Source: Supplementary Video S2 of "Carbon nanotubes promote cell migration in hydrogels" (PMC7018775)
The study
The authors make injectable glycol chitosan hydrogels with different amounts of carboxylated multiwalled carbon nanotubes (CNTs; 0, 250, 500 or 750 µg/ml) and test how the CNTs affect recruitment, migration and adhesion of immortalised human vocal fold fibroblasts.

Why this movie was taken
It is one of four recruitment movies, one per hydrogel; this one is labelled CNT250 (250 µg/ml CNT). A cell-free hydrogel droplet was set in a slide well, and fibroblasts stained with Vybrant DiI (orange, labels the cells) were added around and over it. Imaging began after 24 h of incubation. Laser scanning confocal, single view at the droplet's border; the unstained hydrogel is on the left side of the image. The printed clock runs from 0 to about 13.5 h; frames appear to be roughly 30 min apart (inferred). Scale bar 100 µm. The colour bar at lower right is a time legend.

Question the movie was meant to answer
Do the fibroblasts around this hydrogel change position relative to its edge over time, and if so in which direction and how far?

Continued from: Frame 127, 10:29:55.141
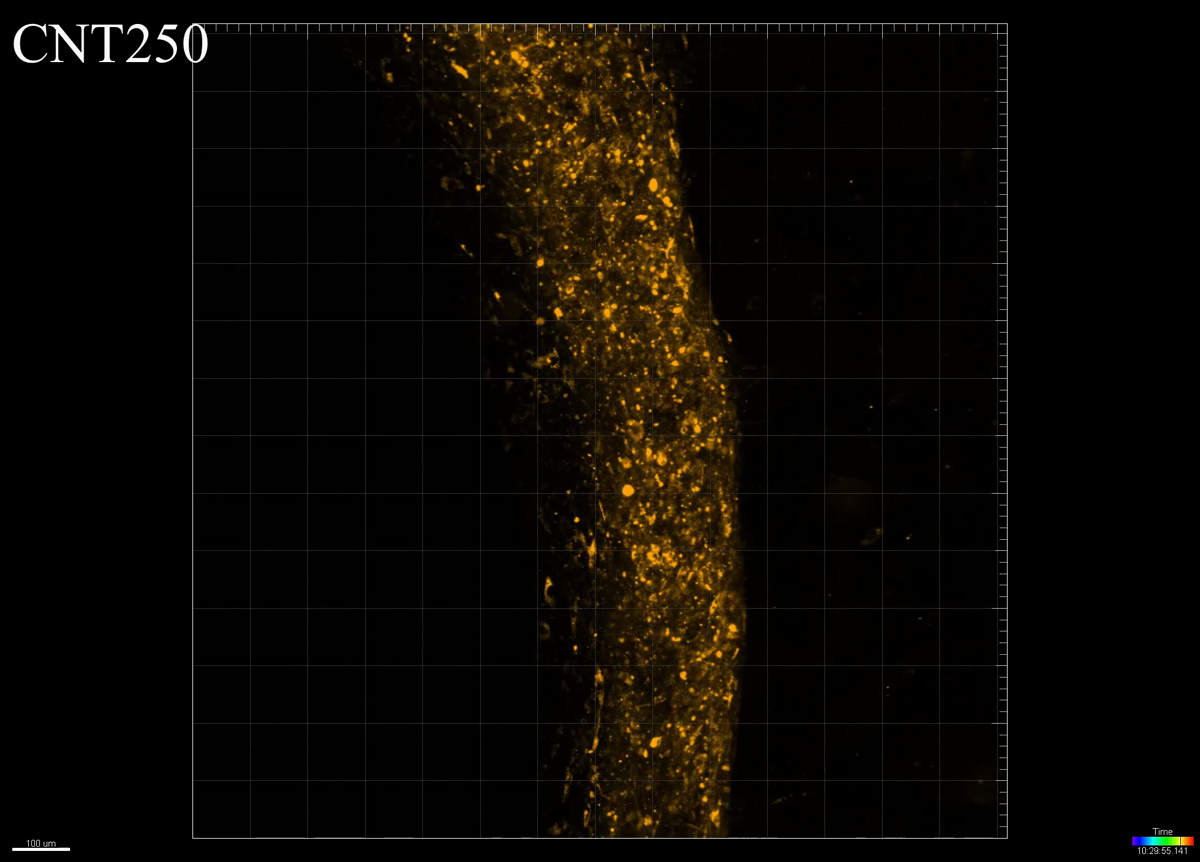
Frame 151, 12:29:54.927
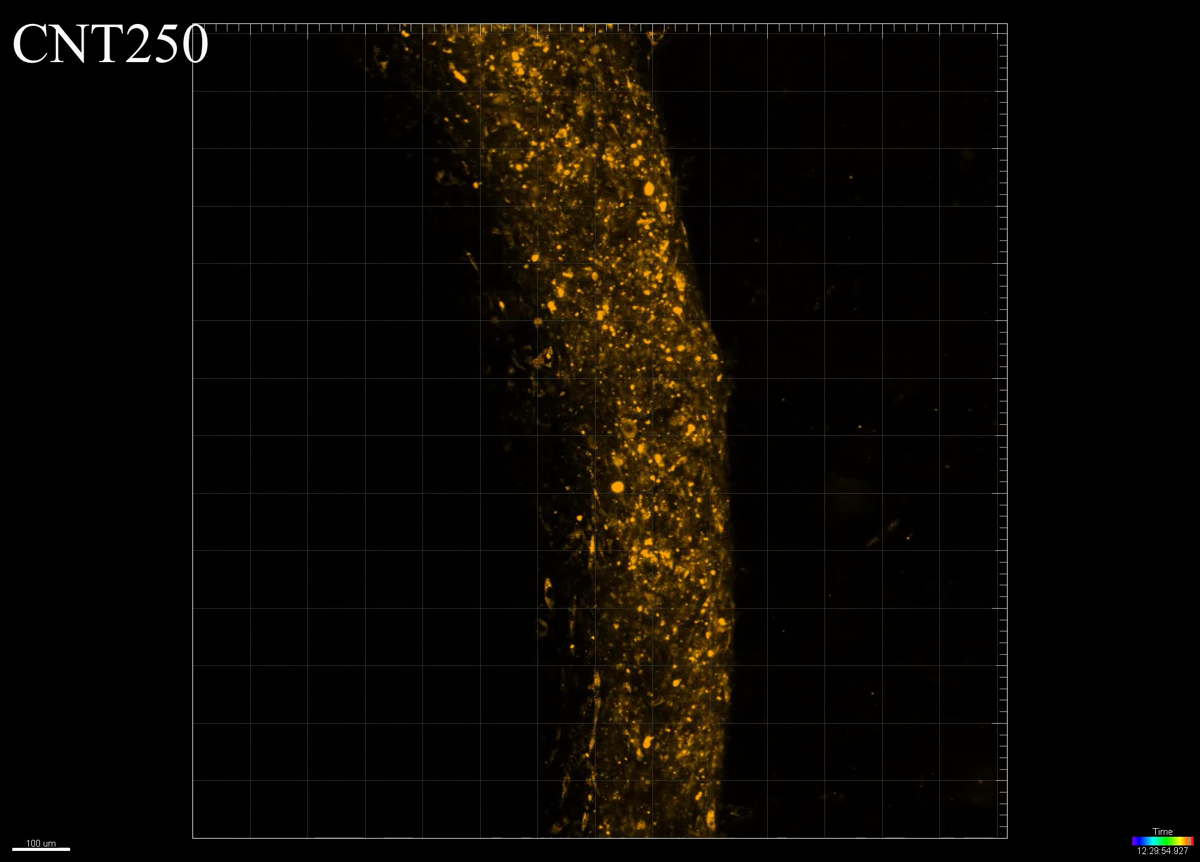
The fibroblast sheet is still shortening toward the gel, but more slowly over most of its length, while its upper end, long the best anchored part, now gives way most. The free margin there moved about 40 µm, mostly in the first hour, continuing the spread of adhesion loss. Lower down, the mid-sheet landmark and a marginal body each moved about 20 µm, down from 30. The landmark almost stopped in the middle of the interval, then moved about 10 µm in the last half hour, so contraction probably still works against intermittent slip rather than running out. Gel deformation could add to this.

At the front, two slender cells drifted 15–20 µm along it and back toward the population, while dense-band cells just behind moved about 10–15 µm gelward. The band is closing on the front without advancing it.

The isolated fibroblast beyond the margin now appears as two aligned slender bodies spanning about 70 µm, either one stretched cell or two, possibly after division.

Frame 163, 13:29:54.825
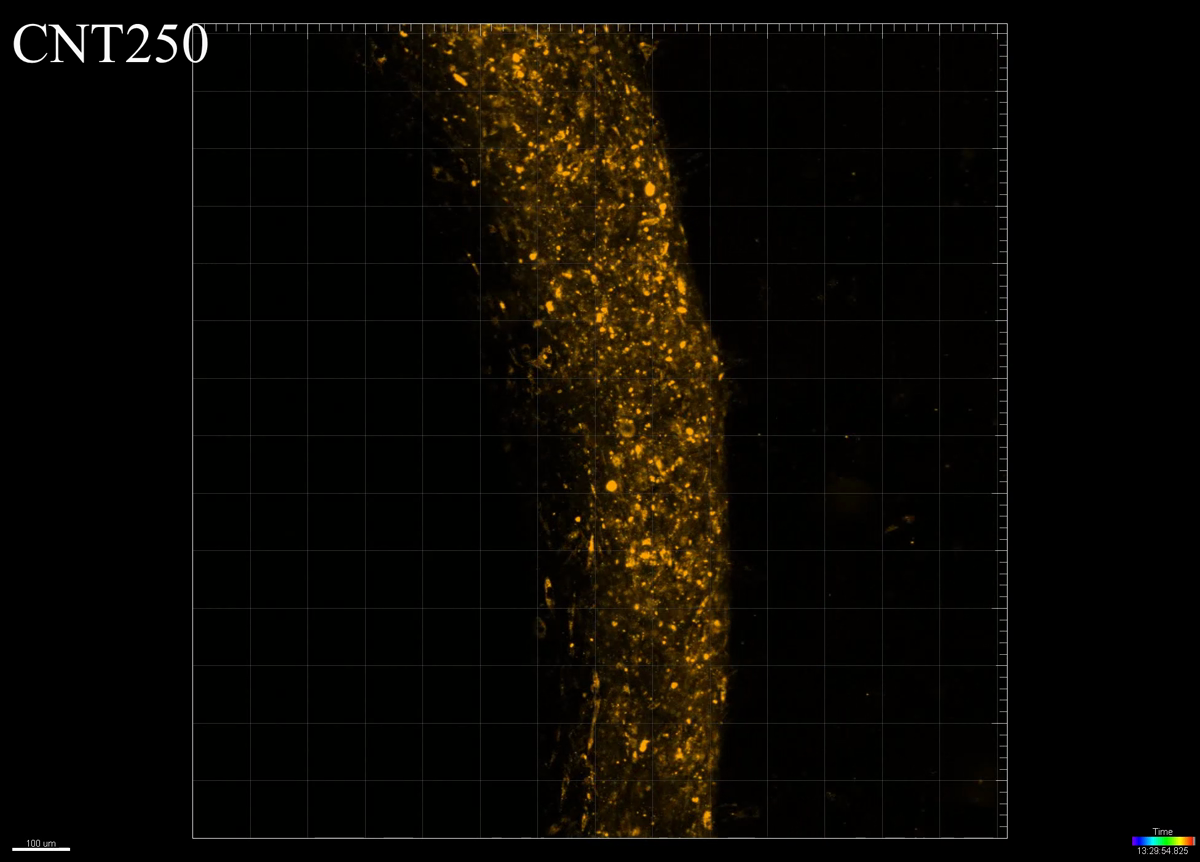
The fibroblast sheet keeps shortening toward the gel, and its upper end has stopped giving way. Bodies on the upper free margin hardly moved, so adhesion there has probably re-formed or the local tension has been spent. Lower down, the mid-sheet landmark and a marginal body each crept about 8–10 µm in the hour, matching the previous average, so contraction probably continues against the remaining grip, though gel deformation is still possible.

Slender cells at the gel-side front stayed within about 10 µm of their positions. Over the recording, then, collective compaction brought cells hundreds of micrometres gelward, mostly in the first half hour, without visible front advance; the unstained gel hides its exact edge.

Beyond the margin, the two aligned slender bodies moved about 25–40 µm outward again. The trailing one partly caught up, which fits one fibroblast retracting its rear or two crawling independently, so individual outward migration persists while the sheet retracts.

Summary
Fibroblasts beside the gel behave as a connected sheet under tension: adhesions hold it, and it shortens where they give way. At 0 h cells spread from a ragged front near the gel to beyond the opposite side of the view. By 0.5 h the far side had pulled in by more than 250 µm, leaving a smooth, dense free margin, while front cells stayed put. This probably reflects adhesion failure and recoil.

The margin then crept another 165–230 µm gelward by 13.5 h, averaging about 15 µm per hour. At mid-height the populated zone narrowed from roughly 530 to 340 µm. Creep was uneven: the sheet almost stalled behind its rim from 2.5 to 5 h, shortened in pulses in its lower half at 5–6.5 h and more strongly at 7.5–9 h, and from 9.5 h the upper margin lost its outward-projecting cells and gave way. This is consistent with adhesions slipping under tension. Early on, the gel-side half barely moved; later the mid-sheet moved with the margin, closing on the front. Meanwhile one fibroblast left the margin and crawled outward from about 4.5 h, and others lay beyond it by 10 h. Gel deformation could contribute throughout.

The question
Yes, most fibroblasts changed position, predominantly gelward. Free-margin cells moved more than 250 µm between the 0 and 0.5 h frames and about 165–230 µm more by 13.5 h. A mid-sheet body moved about 80 µm from 6.5 to 13.5 h. Tracked front cells mostly ended about 10–65 µm from their starting places, the longer moves mainly along the front, so no invasion is visible.

The movie answers partly. Direction and distance are clear for the sheet, but the gel is unstained, so its edge and any deformation are unseen, and cells high on the droplet might lie out of focus. Collective retraction cannot be equated with individual recruitment. The early collapse also occurs without nanotubes. From 0.5 to 13.5 h the cell-covered area then fell by about a third here, a fifth at 500 and a tenth at 750 µg/ml, but rose slightly in the control. One field per gel, without a graded trend, cannot establish a nanotube effect.

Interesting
First, the sheet collapsed abruptly before 0.5 h in all four wells, recorded on the same clock. I am confident that it happened and that nanotubes were not needed; a shared disturbance is a likely trigger, since shaking or a medium change makes dense fibroblast sheets peel and contract, even when Rho-kinase or actin remodelling is blocked (PMC13274700). Imaging every minute with gel-embedded beads, after deliberate or no disturbance, with and without blebbistatin, would separate stored tension, active contraction and gel folding.

Second, later retraction came in pulses that the other wells do not share at those times, and projecting cells disappeared as the upper margin gave way. Local adhesion failure under tension could explain this; confidence is moderate, because adhesions are unlabelled. Paxillin imaging with traction-force microscopy, and a more adhesive well coating, would test it.

Third, a fibroblast moved about 90 µm outward between 6.5 and 13.5 h, opposite to the sheet, and at least one other also moved outward. The movement is clear, although the first later appeared as two bodies. It could mean contact-inhibited dispersal, or simply random crawling with weak gel attraction; a few cells cannot decide. Nuclear labelling and tracking many sparse cells near gel, nanotube-free gel and no gel would separate these.

